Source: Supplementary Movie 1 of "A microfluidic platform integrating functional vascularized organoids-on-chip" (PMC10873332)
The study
The authors trap human cell aggregates in a U-cup-shaped site that bypasses a serpentine channel loop, surround them with endothelial cells in fibrin gel, culture them under syringe-pump flow, and test vessel formation, flow and tissue function.

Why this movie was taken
It is a flow test on a trapped mesenchymal spheroid (human fibroblasts plus GFP-labelled HUVEC endothelial cells) with RFP-labelled HUVECs seeded in the surrounding gel. On day 13 of culture, fluorescent microbeads (1 µm according to the matching figure) were injected at 10 µl/min. Fluid can take the route through the trap (path A) or the serpentine loop (path B). Images are greyscale widefield fluorescence; the beads are fluorescent, and the cells are not shown in separate colours. The file holds two movies in sequence: raw images, then a version made by successive image subtraction that shows only moving objects. The printed clock runs in seconds and may restart for the second part; stated capture rate 15 Hz. Scale bar 200 µm.

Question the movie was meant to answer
Where do beads travel in and around the trap site, and do they follow the endothelial network?

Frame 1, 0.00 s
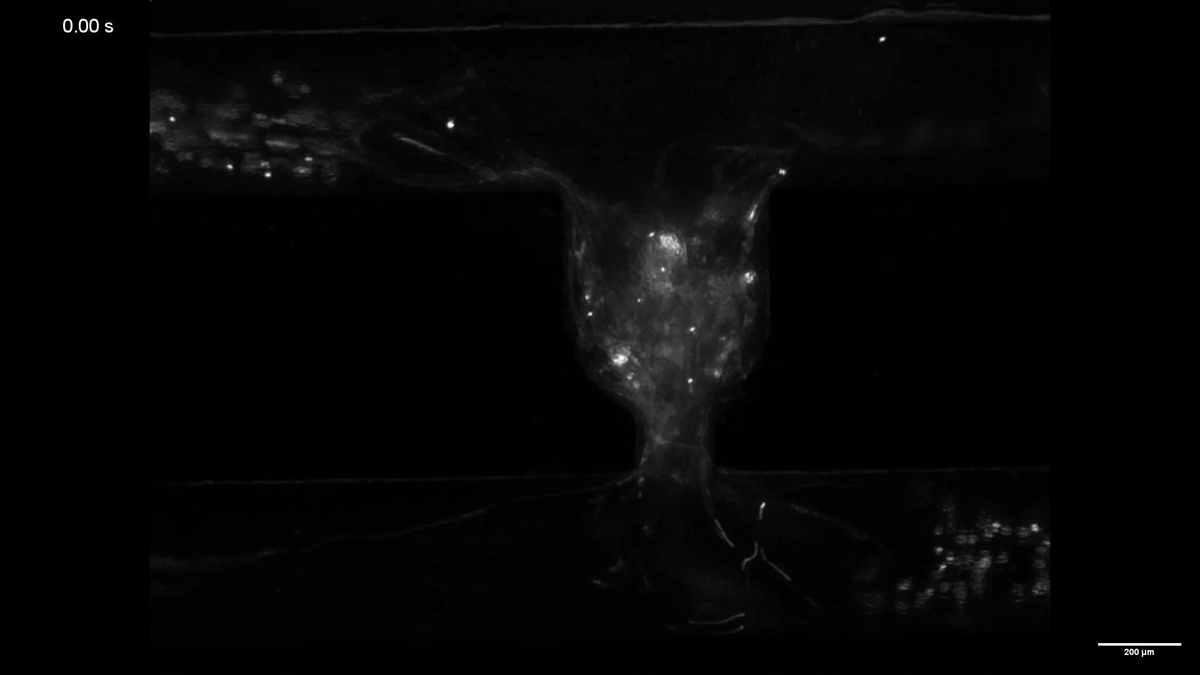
A trapped mesenchymal tissue sits across a shortcut between two limbs of a perfused channel, after 13 days in which fibroblasts and endothelial cells could remodel it together. In such co-cultures, fibroblasts secrete angiogenic factors and matrix and support endothelial cells as they sprout, join and hollow into tubes. Here the HUVECs inside the spheroid would have to connect with those in the surrounding fibrin to make a continuous path. Syringe-driven fluid divides between the tissue route and the serpentine loop according to their resistances, so beads, too large to cross intact endothelium readily, test whether open lumens carry flow.

The tissue fills the cup and narrows into the neck, and thin strands fan from the neck into the lower channel and from one shoulder of the cup into the upper one, suggesting that cells have grown beyond the trap. Beads appear already present: dense groups lie in both channels, and narrow curved and forked streaks below the neck fit beads moving along branching, confined paths during the exposure. Bright clumps within the cup may be lodged beads or bright cells. One frame cannot establish flow direction, or separate perfused vessels from gaps in the gel or along the wall.

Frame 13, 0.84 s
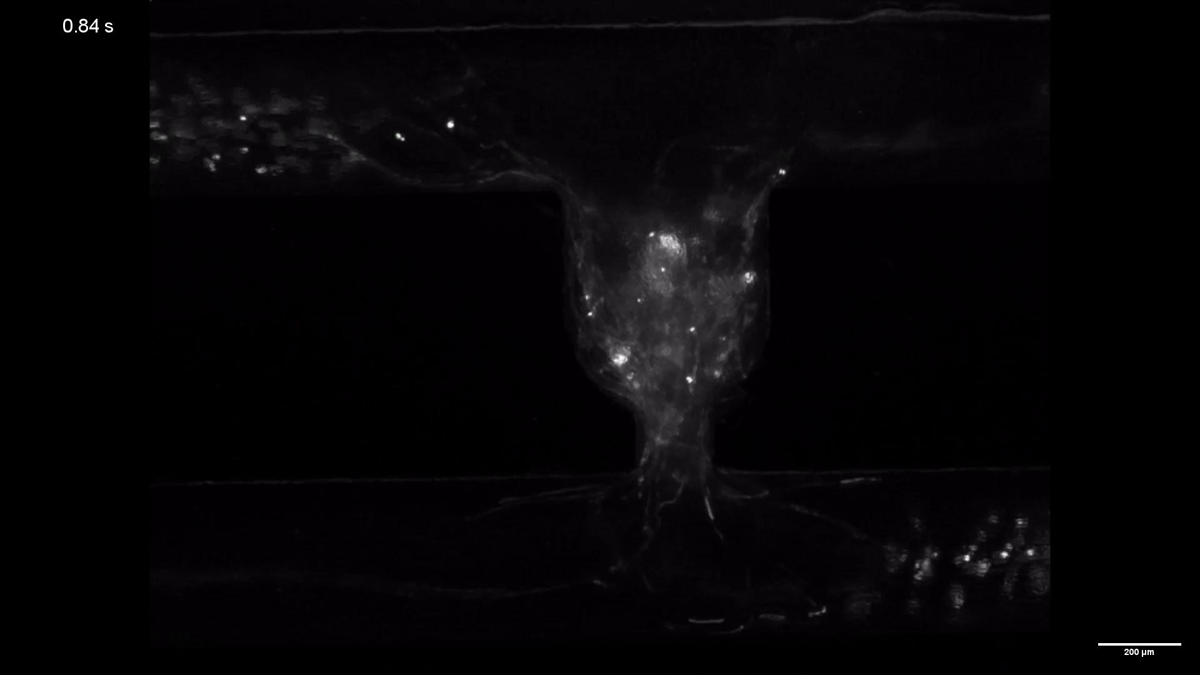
Fluid is moving through discrete, branching routes around and into the tissue rather than seeping evenly through the gel. Bead streaks appear and vanish along narrow curves: around a dark island beside the cup's shoulder, in winding loops over its mouth, along its side and neck, then fanning out both ways below the neck. Their repeated confinement to curved paths fits connected endothelial lumens, though gel clefts or gaps along the wall could also guide beads. The bead swarms in both channels are flowing toward the tissue: matched groups shift about 60 µm between neighbouring frames in the upper one (about 0.8 mm/s) and about 25 µm in the lower one (about 0.35 mm/s). Near the tissue they give way to these few paths, as expected if gel and cells close off most of the channel.

Several bright spots inside the cup stay fixed, so they are trapped beads or bright cells, not flow. The brightest forked strands below the neck came and went, so they were bead tracks, but thinner strands there and around the shoulder and mouth do not move and are probably cell outgrowth. Direction inside the narrow routes is not yet shown.

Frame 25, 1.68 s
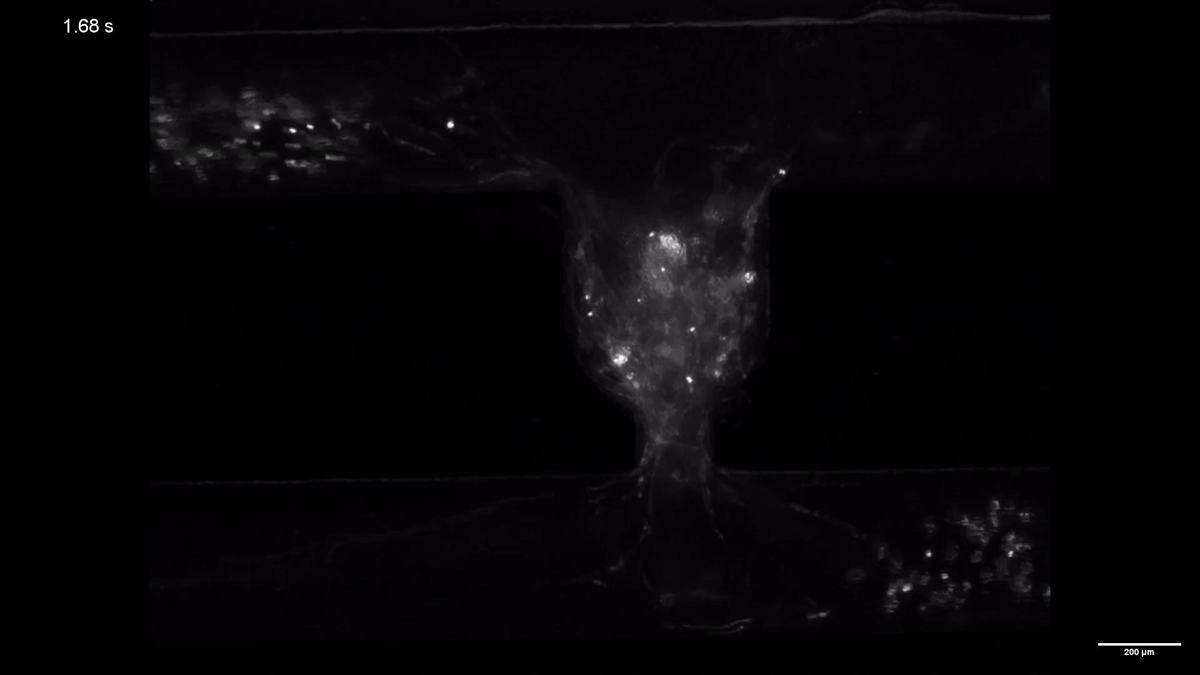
The same narrow routes keep carrying beads, so they behave as standing conduits rather than chance gaps. Tracks recur around the dark island at the cup's shoulder, over its mouth, and from the neck into the lower channel, where one long curve reaches far to the side opposite the swarm. Another repeatedly links the neck with the swarm's edge. Both swarms hold their outline while beads stream through them toward the tissue, so their edges probably mark where open channel meets cell-filled gel.

Slanting tracks cross the dark island, as one already did at 0.00 s, so it is not the impermeable block its outline suggests. Near it one bright spot stays fixed while others disappear between frames: a lodged bead or a bright cell sits beside flowing paths. Some tracks reach tens of micrometres in one exposure; if each is a single bead, speed approaches 1 mm/s, consistent with pressure-driven flow and far too fast for diffusion. A brief hooked track in the lower cup hints at a path inside the tissue, but most tissue signal is static. Direction within the narrow routes and an endothelial lining remain unproven.

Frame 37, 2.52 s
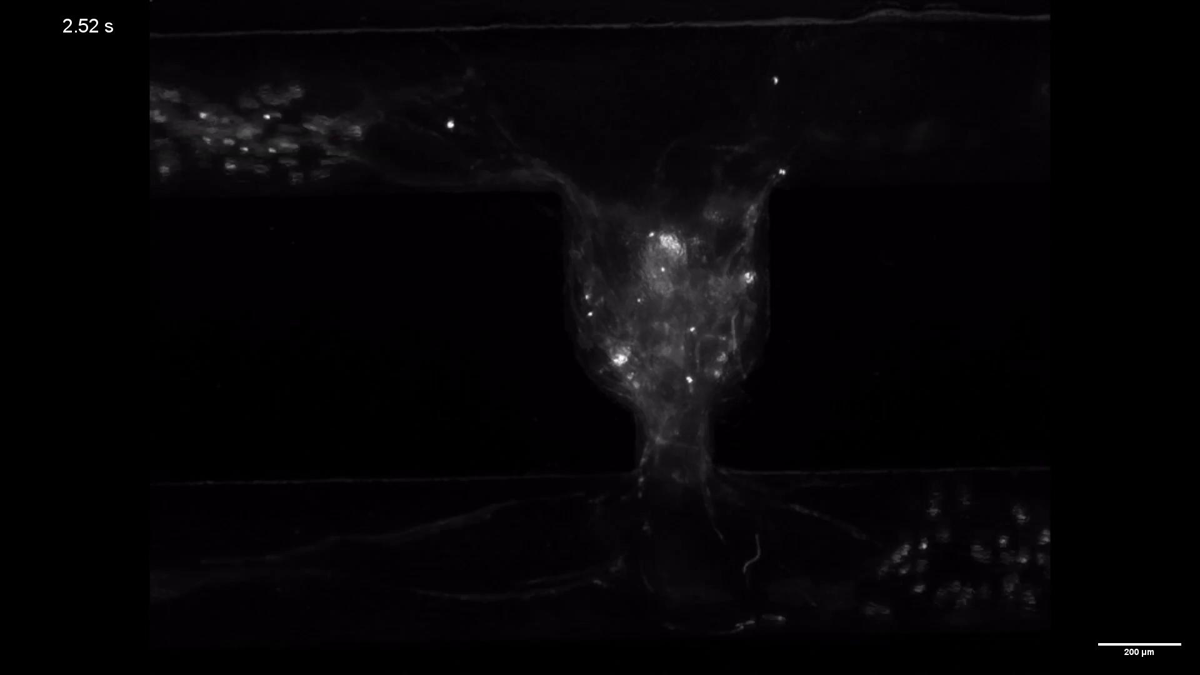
Flow now shows more clearly inside the tissue as well as around it. In the lower cup, on the side away from the upper swarm, beads trace a long, nearly straight path toward the neck and, beside it, a fainter angular loop. Both are absent at 1.68 s, so they are moving beads, not cells, and they strengthen the case for a branched perfused route hinted at by the earlier hooked track. Widefield images cannot tell whether it lies within the spheroid or over its surface.

Beads also outline a near-continuous course from the upper swarm's edge, along the channel wall and over the shoulder into the cup. Below the neck, a second long curve joins the one running away from the lower swarm, and a sinuous track appears on the other side. Intermittent use of separate branches probably reflects sparse beads more than vessels opening or closing, since remodelling takes hours. The fixed bright spots have not moved. Beads still reach the tissue from both swarms, but direction along the tissue branches remains unresolved.

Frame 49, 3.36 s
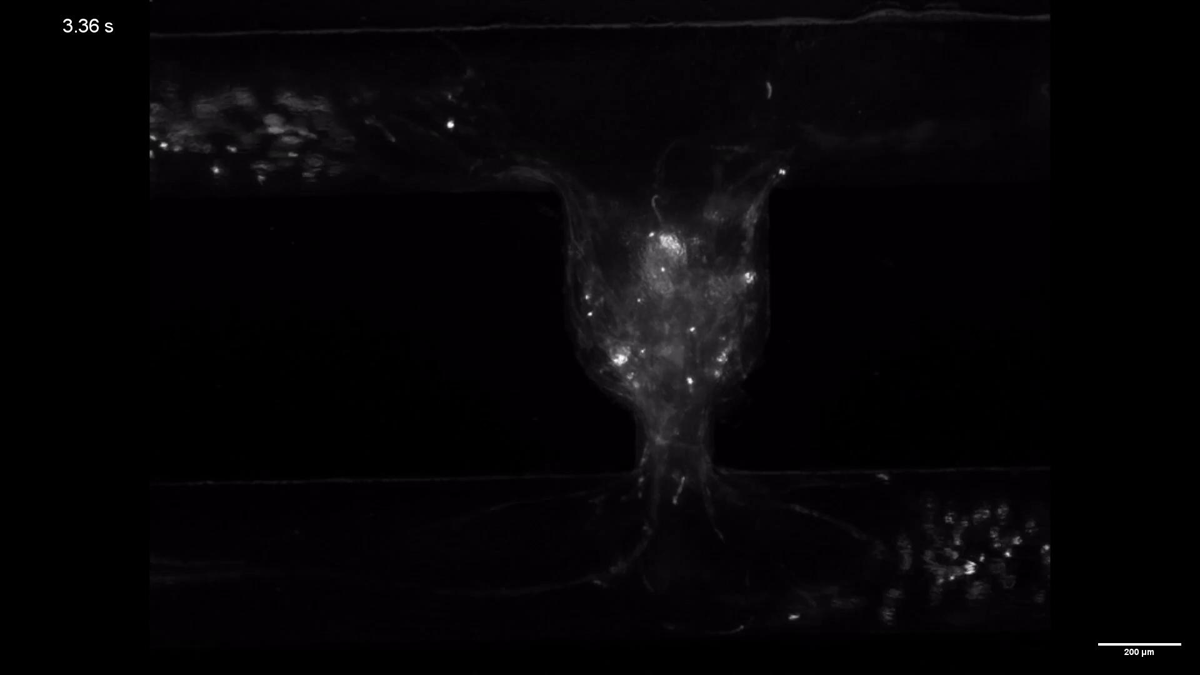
Fluid in both channels keeps flowing toward the tissue. Upper-swarm beads keep their spacing as they advance to the tissue-facing edge, about 45 µm between closely spaced frames or roughly 0.6 mm/s, while lower-swarm beads also approach, at about half that speed. Other frame pairs show about twice the shift in both channels at once, so the film probably skips frames, and single-step speeds are uncertain by up to a factor of two. Past the upper swarm's edge, beads continue as separate thin streaks angled toward the cup's shoulder, so the stream probably divides into narrow passages where the gel-filled region begins.

At the cup's mouth, a new hooked track runs from the overlying arc to the static bright clump, suggesting a second entry near the middle of the tissue. At the other end, successive streaks low in the neck fit beads leaving for the lower channel, where a curved branch turns sharply away from the lower swarm. Through-flow from cup to neck is therefore likely, though no single bead is followed across the tissue. Other branches fade, probably between bead passages. Bead paths still cannot prove an endothelial lining.

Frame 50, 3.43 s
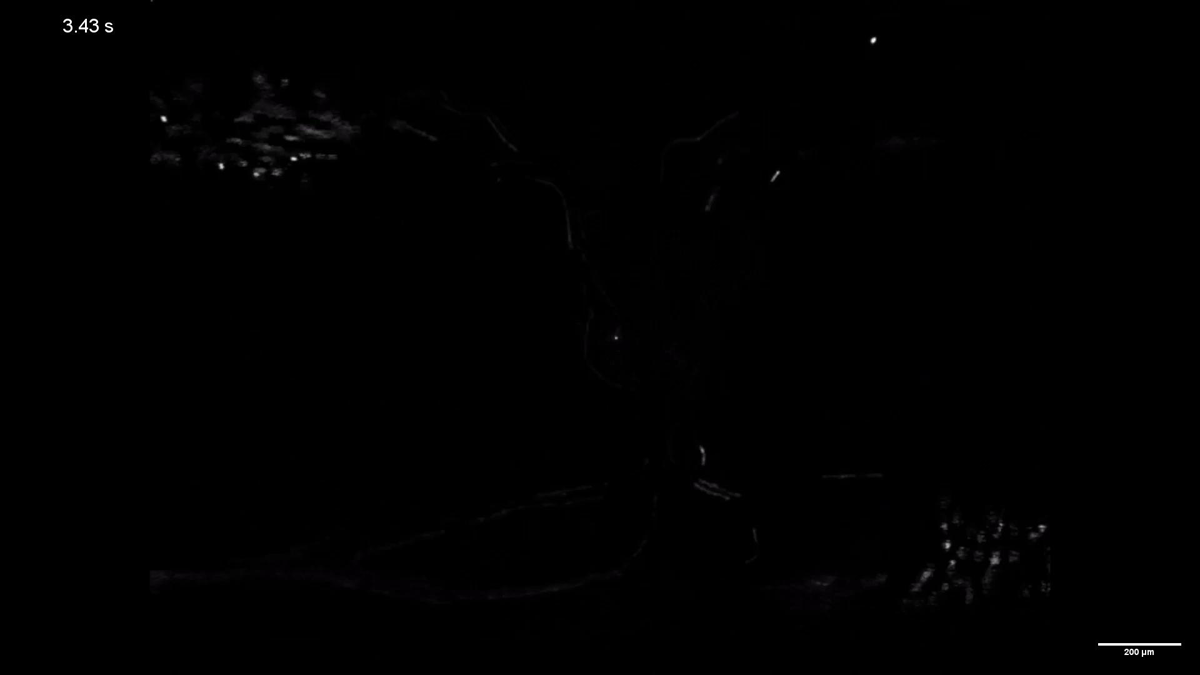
Bead traffic in this frame lies mostly along the tissue's flanks, with only faint tracks in its core. The abrupt loss of tissue signal is the switch to image subtraction, so the cells have not changed. Matched beads in both swarms sit one step upstream of their places in the opening image, so the film has returned to the start of the same recording, not advanced by 0.07 s. The clumps in the cup cancel out, supporting lodged beads or bright cells.

On the upper swarm's side, beads round the shoulder into the cup, where faint tracks separate: one slants inward, the other hugs the cup's curve toward the neck. This fits a branching vessel, though a gap along the wall could explain the outer arm. Just beyond the inner arm's end, beside a static clump, a compact spot appears where none was fixed before. It is probably a bead slowed in a narrow or low-flow segment, or one travelling in depth.

Other tracks lie at the opposite shoulder and over the cup's mouth. Below the neck, two long curves converge away from the lower swarm, consistent with branches rejoining. The quiet core may still carry slow, sparse or out-of-focus beads.

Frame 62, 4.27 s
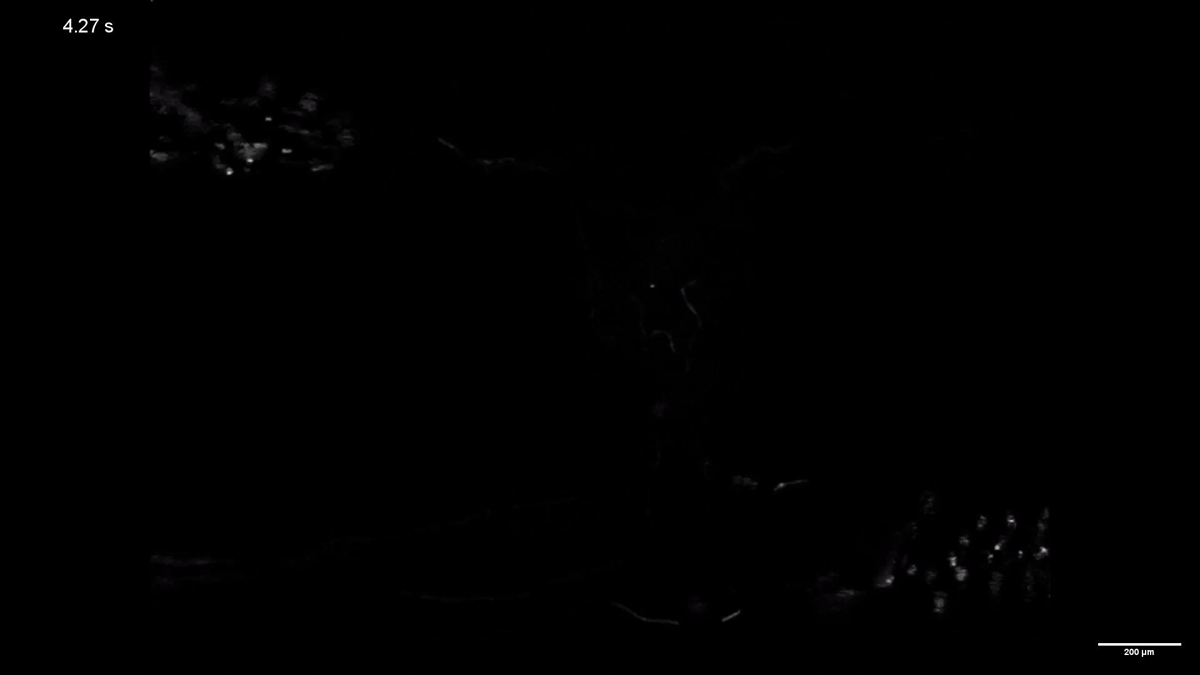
Beads are also crossing the middle of the tissue, so the few core tracks at 3.43 s were a momentary lull. Over this interval, short, sharply bent tracks appear repeatedly in the central cup; now a hooked track and a longer winding one lie side by side there. Those tight turns suit a tortuous capillary-like plexus better than a gap along the trap wall, although tracks over the spheroid's surface could look similar.

The compact spot beside the inner arm has gone and another sits higher in the core, so these beads pause or travel in depth rather than lodge permanently.

The far shoulder also feeds the cup: bright streaks there step about 100 µm down the wall into the cup from 3.43 to 3.50 s, and again from 3.71 to 3.78 s. On the near side, at 3.99 s, two arcs around the dark island merge at the shoulder before entering the cup; at 3.85 s the neck outlet forks to both sides. Such loops and forks are typical of anastomosed vessels, and they give fluid parallel routes. Changing use of branches still probably reflects sparse beads. An endothelial lining remains unproven.

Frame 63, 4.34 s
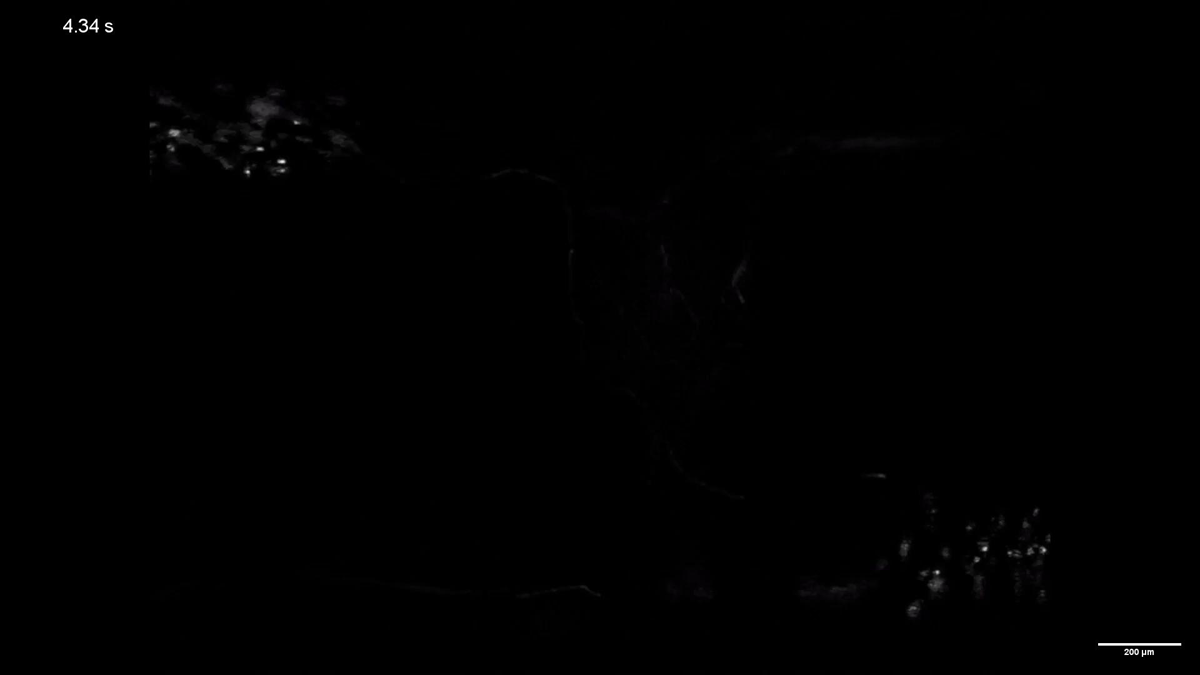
Fluid now marks out nearly the whole crossing at once. A faint track leaves the upper swarm, an arc bends over the shoulder and runs down the cup's side, and further down another track passes through the lower cup and neck, then curves out toward the lower swarm. Gaps remain, so this is probably several beads on one route rather than one bead followed across, but it strengthens the case for through-flow.

The side and neck streaks each span roughly 300 to 400 µm. If single beads drew them in one 15 Hz frame, speeds reach about 5 mm/s, well above the 0.6 to 0.7 mm/s in the upper swarm, as expected when flow converges into narrow conduits; beads in file would lower that estimate.

Fainter, angled tracks still cross the core, while the far flank, where beads were seen moving down into the cup, carries its own bent track. Past that shoulder, a broad, probably out-of-focus track lies along the upper channel beyond the tissue; whether fluid leaves or arrives there is not shown.

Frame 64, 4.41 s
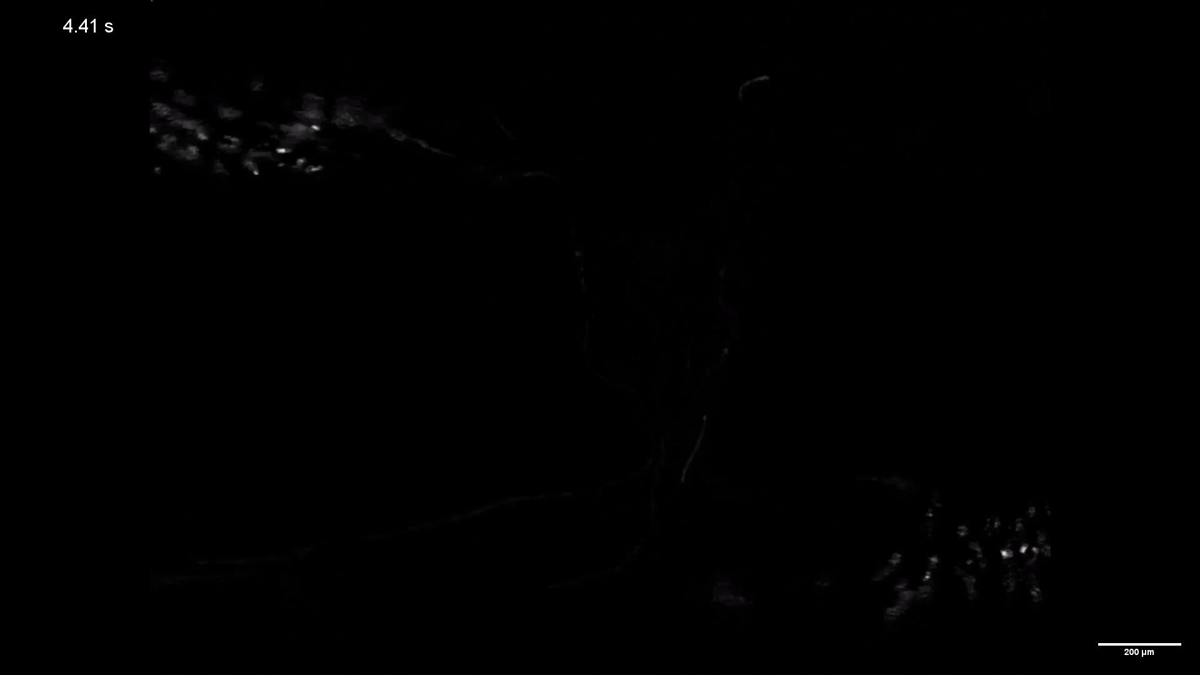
The tissue's two flanks now appear to drain into a shared neck, which then divides. On the far flank, where 4.34 s showed only a bent track, beads mark an interrupted line down the cup's side and into the neck. The near flank carries its own line, curving inward lower down. Below the neck, two long tracks separate and run away from the lower swarm, one over about 1 mm, too long for a plausible single bead. At 4.34 s a track ran from the neck to the other side instead, so the outlet probably feeds several parallel branches.

Upstream, matching beads in the upper swarm advance about 50 µm in 0.07 s, near 0.7 mm/s, in line with the earlier estimate. One bead near the wall appears to move about half as far, as expected with wall drag. At the swarm's edge, a diffuse group gives way to a tapering track toward the shoulder, consistent with acceleration into a narrow entrance.

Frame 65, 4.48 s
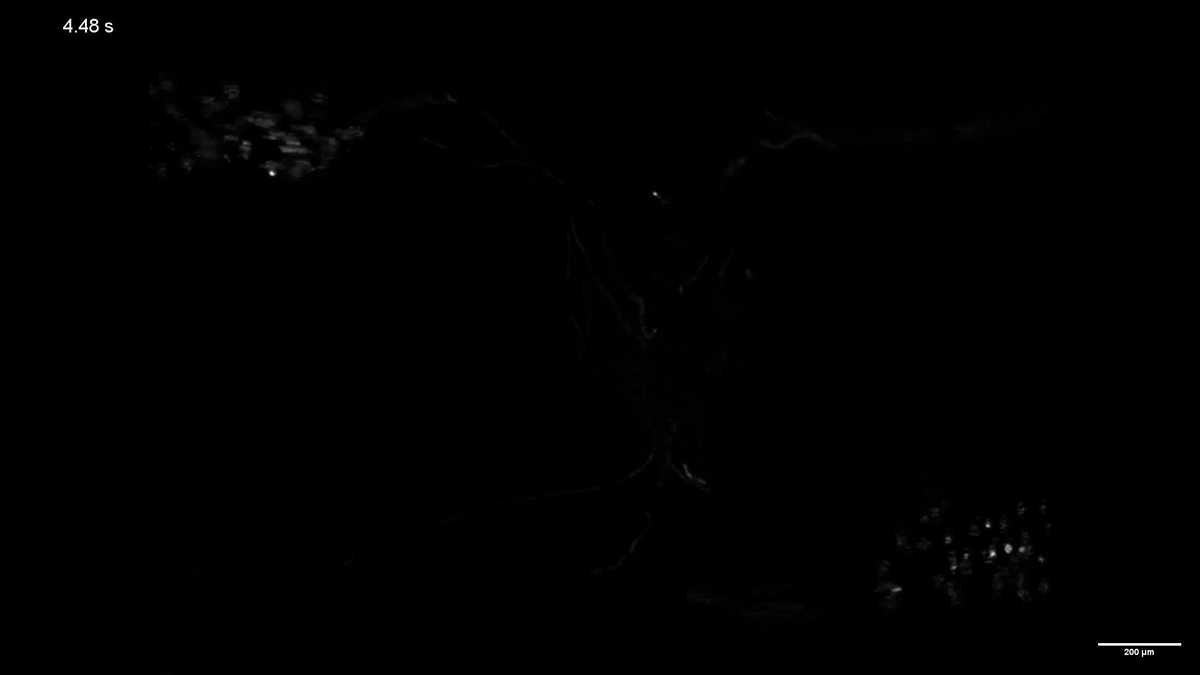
Beads now outline a core-directed supply within the tissue: from the near shoulder, at least two roughly parallel tracks slant inward and meet at a small hook in the mid-cup, while shorter tracks from the far side angle toward the same region. At 4.41 s beads marked mainly the flanks, so this switch within one frame reflects which branches happen to hold beads, not remodelling. Converging inner branches fit an anastomosed network better than a single gap along the trap wall, though widefield imaging could still place them over the spheroid's surface.

Upstream, the arc over the dark island is in use again and leads to that shoulder. Past the far shoulder, a forked track joins a broad streak along the upper channel, probably part of the route to the serpentine loop.

The neck again forks, with branches to both sides. Beads in the lower swarm are themselves moving toward the tissue, so that swarm is probably fluid returning from the loop, and the branch pointing at it cannot simply empty into it; the two streams probably meet in the network below the neck.

